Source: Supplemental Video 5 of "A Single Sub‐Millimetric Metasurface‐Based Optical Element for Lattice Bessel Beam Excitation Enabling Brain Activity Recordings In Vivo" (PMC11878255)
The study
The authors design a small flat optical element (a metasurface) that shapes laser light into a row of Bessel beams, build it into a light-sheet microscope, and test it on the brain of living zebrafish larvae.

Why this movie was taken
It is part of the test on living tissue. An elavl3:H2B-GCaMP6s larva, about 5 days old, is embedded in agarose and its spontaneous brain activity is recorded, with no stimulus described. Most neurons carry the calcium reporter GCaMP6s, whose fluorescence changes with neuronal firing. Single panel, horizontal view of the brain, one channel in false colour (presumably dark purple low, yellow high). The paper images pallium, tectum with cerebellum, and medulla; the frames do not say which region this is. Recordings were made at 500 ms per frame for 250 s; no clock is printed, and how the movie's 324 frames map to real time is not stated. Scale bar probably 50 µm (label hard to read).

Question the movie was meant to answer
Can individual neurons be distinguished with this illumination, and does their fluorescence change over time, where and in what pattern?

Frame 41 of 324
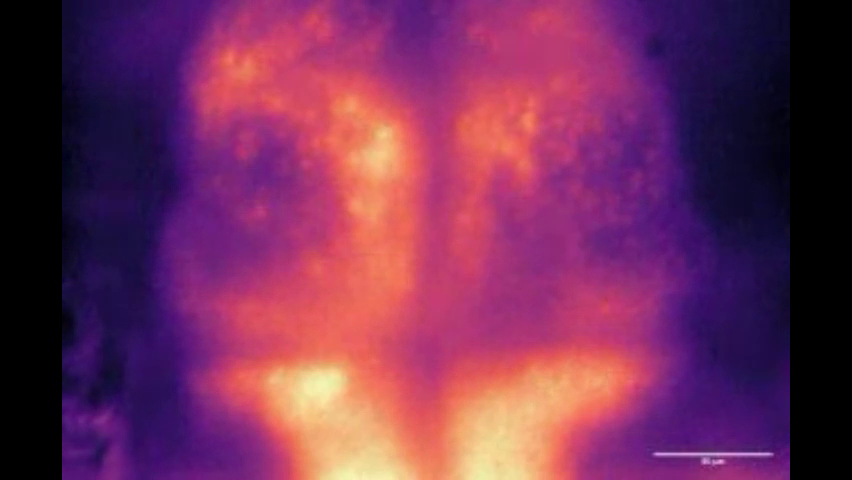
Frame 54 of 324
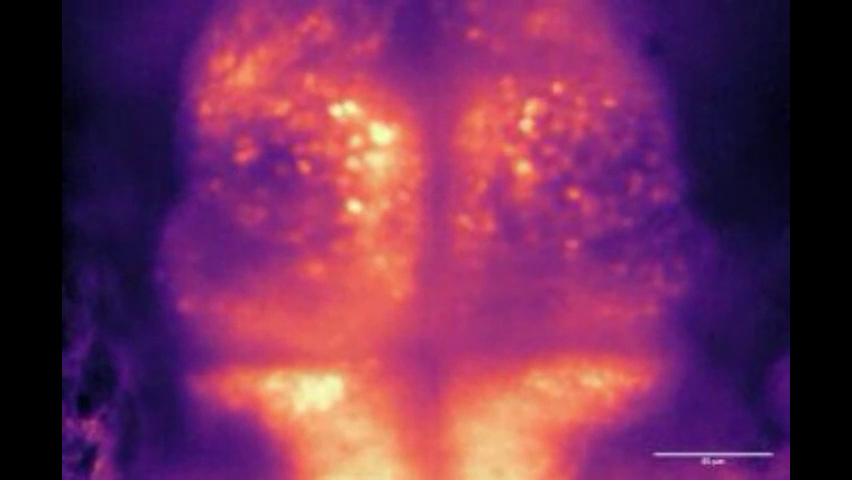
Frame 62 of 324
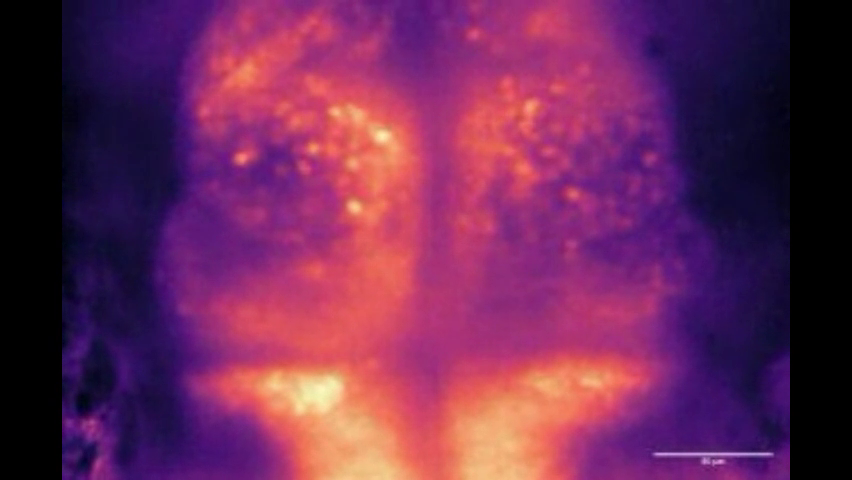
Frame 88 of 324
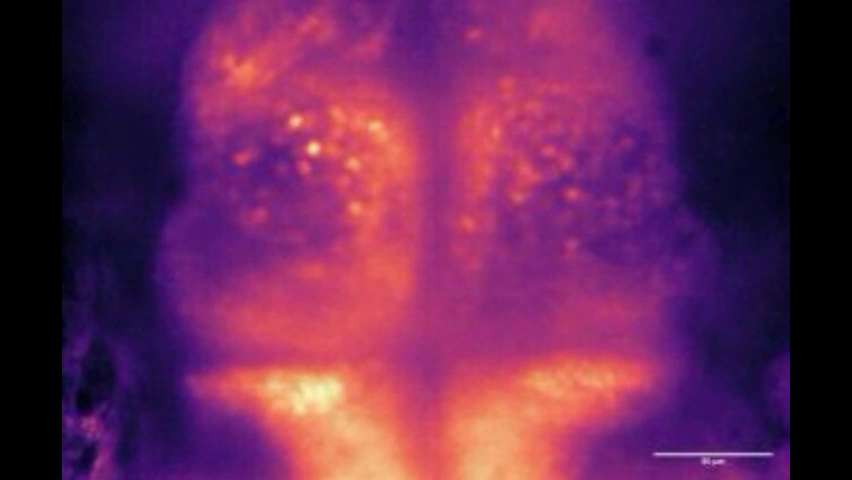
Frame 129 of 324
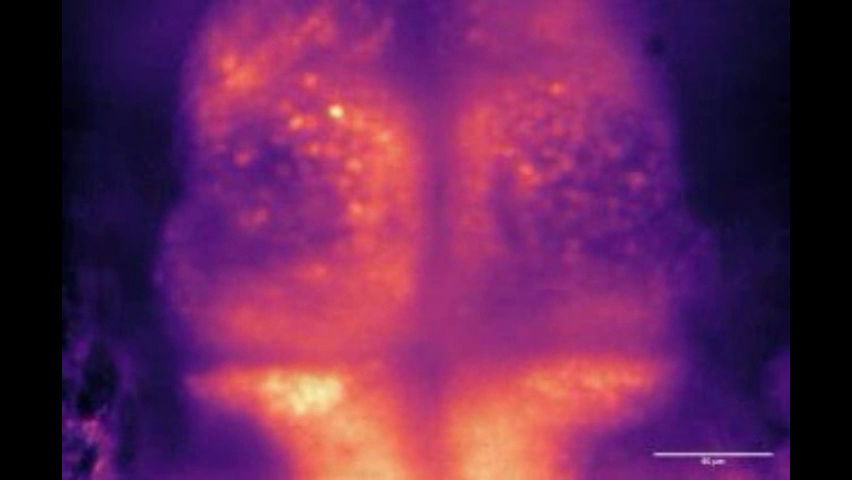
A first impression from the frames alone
A two-sided rim group lights before two of the three bursts, while the tissue is still sharp. At frame 296, before the blur, nuclei along the far rim opposite, an oblique row in the cluster's hemisphere and the future dominant neuron are all bright, and the whole cluster joins only at 300-301. Before the first burst, at 28-37, single far-rim nuclei are also bright on both sides while the midline cluster is ordinary. This would put a small distributed group ahead of both displacement and burst, and so suggest that activity leads movement rather than only reporting it (inference). The second burst shows no clear rim lead by frame 185. The rim group opposite also rises at 155-157 without a cluster burst, so the group is neither necessary nor sufficient.

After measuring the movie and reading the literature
Edge neurons flash before one of three bursts
In one zebrafish larva, six neurons near the front edge of the two forebrain halves and one strong neuron further back brightened two to four frames before one of three bursts, but this grouping is within what chance could give, also occurred without a burst, and came after small tissue movements.

The claim was that far-rim nuclei on both sides light before two of three bursts, so that activity leads movement. The tests that could be run go mostly against it; a tail record, depth imaging and more bursts are missing. A clean lead exists before one burst of three. Shifting each rim nucleus's onsets at random gives an equally strong grouping before at least one of the three bursts in 23% of runs.

What is seen before the third burst is real. Six rim or arc nuclei picked by eye, on both sides, brighten from frames 294-295, and the later dominant neuron from 295. A stricter automatic count gives 4 of 25 rim nuclei against 3 of 117 others at 294-296, only one of the four on the left. The midline cluster stays at baseline to 296 and climbs from 297-298. Fine contrast elsewhere holds until 297, and the large displacement starts at 297-298. The lead is two to four frames, perhaps one to three seconds, as frame time is not stated.

Before the first burst, 4 of 25 rim nuclei have onsets, but so do 13 of 117 others; there is no rim preference, and the cluster is slightly raised from 34. Four of the seven third-burst leaders barely change then, even with a wider search. Before the second burst 1 of 25 rim nuclei has an onset, and rim and cluster rise together at 186-187.

Rim groups also occur alone. Of five episodes with three or more rim onsets in six frames, outside the first burst itself, two are followed by a burst within about ten frames. The mean rim rise at frame 26 exceeds that at 296.

Movement is a further difficulty. Whole-tissue jumps occur at 285 and 291, before the rim rise, and the rim flash at 156-157 coincides with another jump. Only 2 of 9 jumps are followed by such a rise, and traces stay flat for two to three frames after 291. Displacement is not a full explanation, but the tissue was already moving and order does not give cause.

The paper plots pallial bursts (Fig. 3l) but gives no onset order. The nearest opened work has the telencephalon starting drug-induced seizures.

My reading: ordinary scattered firing that grouped once before a burst (about 0.6); a movement-related response is the main rival (about 0.22); a true leading ensemble is possible but unproven (about 0.12). Cause and mechanism are untested.

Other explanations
1. Small movements come first and the rim cells respond to them, or are slowly carried into the plane (about 0.22). For: whole-tissue jumps at 285 and 291, with skin changes at 285, 291 and 297; right rim flash at 156-157 with a 3.0 px jump at 156; masked similarity drifts from 0.98 to 0.90; 3 of 7 leaders weak after the large shift. Against: traces flat at 291-292, rising at 294-295; fine contrast constant; only 2 of 9 jumps (156, 291) are followed by a rim rise above +1. An instantaneous shift is unlikely; slow axial creep cannot be tested in one plane.

2. A real premotor or burst-starting ensemble (about 0.12). For: the order at burst 3, and the leader (526,170) becoming dominant. Against: 1 of 3 bursts, shift test 0.23, mostly different cells before burst 1, rim groups without bursts, movement already under way.

3. Compression or display artefact (below 0.05 for the rim rise). Sharpness steps near 105, 209 and 313 suggest encoder keyframes (inference). Frames 41 and 300 are blurred, so single-nucleus onsets stamped 301 are unreliable. The rim rise is gradual and away from such steps.

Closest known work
Nearest: PMC6424556 (opened, passages): in PTZ-treated, paralysed larvae, telencephalic populations start seizure-like events that spread backwards. Same: forebrain population events with an onset order. Different: drug-induced and regional, with movement blocked.

PMC4841782 (opened, passages): spontaneous swimming; weak motor-related signals in the forebrain, hindbrain ARTR predicts turns; no rim lead in the passages read.

PMC13376501 (opened, passages): ongoing and locomotion-related activity in dorsal telencephalon with raphe input; cites ongoing bursting there; no small anterior leading group in the passages read.

PMC7561350 (opened, passages): telencephalon and habenula active around eye convergence in prey capture; measured by region.

Left as new: one untreated event in which a few anterior-edge nuclei brighten before a pallial burst. Searches found no report of it, within PMC titles and abstracts only.

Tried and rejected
Chance of the grouping, by circular shifts: p = 0.23 over three windows, so the claim is narrowed. Rim enrichment before burst 1: absent, p = 0.35. Blur as cause of the rise: rejected, contrast unchanged to 296. Instantaneous axial shift at 291: not favoured. Rise after every jump: only 2 of 9. Registration error as the reason the cells differ between bursts: local shift is up to about 2.5 px on the right rim, and a wider search raised only (564,90) clearly (17 to 34). Single-nucleus onset medians: rejected, blur stamps many onsets at 301; cluster box used instead. Positive control: the onset measure finds 16 of 18 cluster nuclei at burst 3. Cannot be run here: more bursts, 3D focus, tail record, silencing the cells.

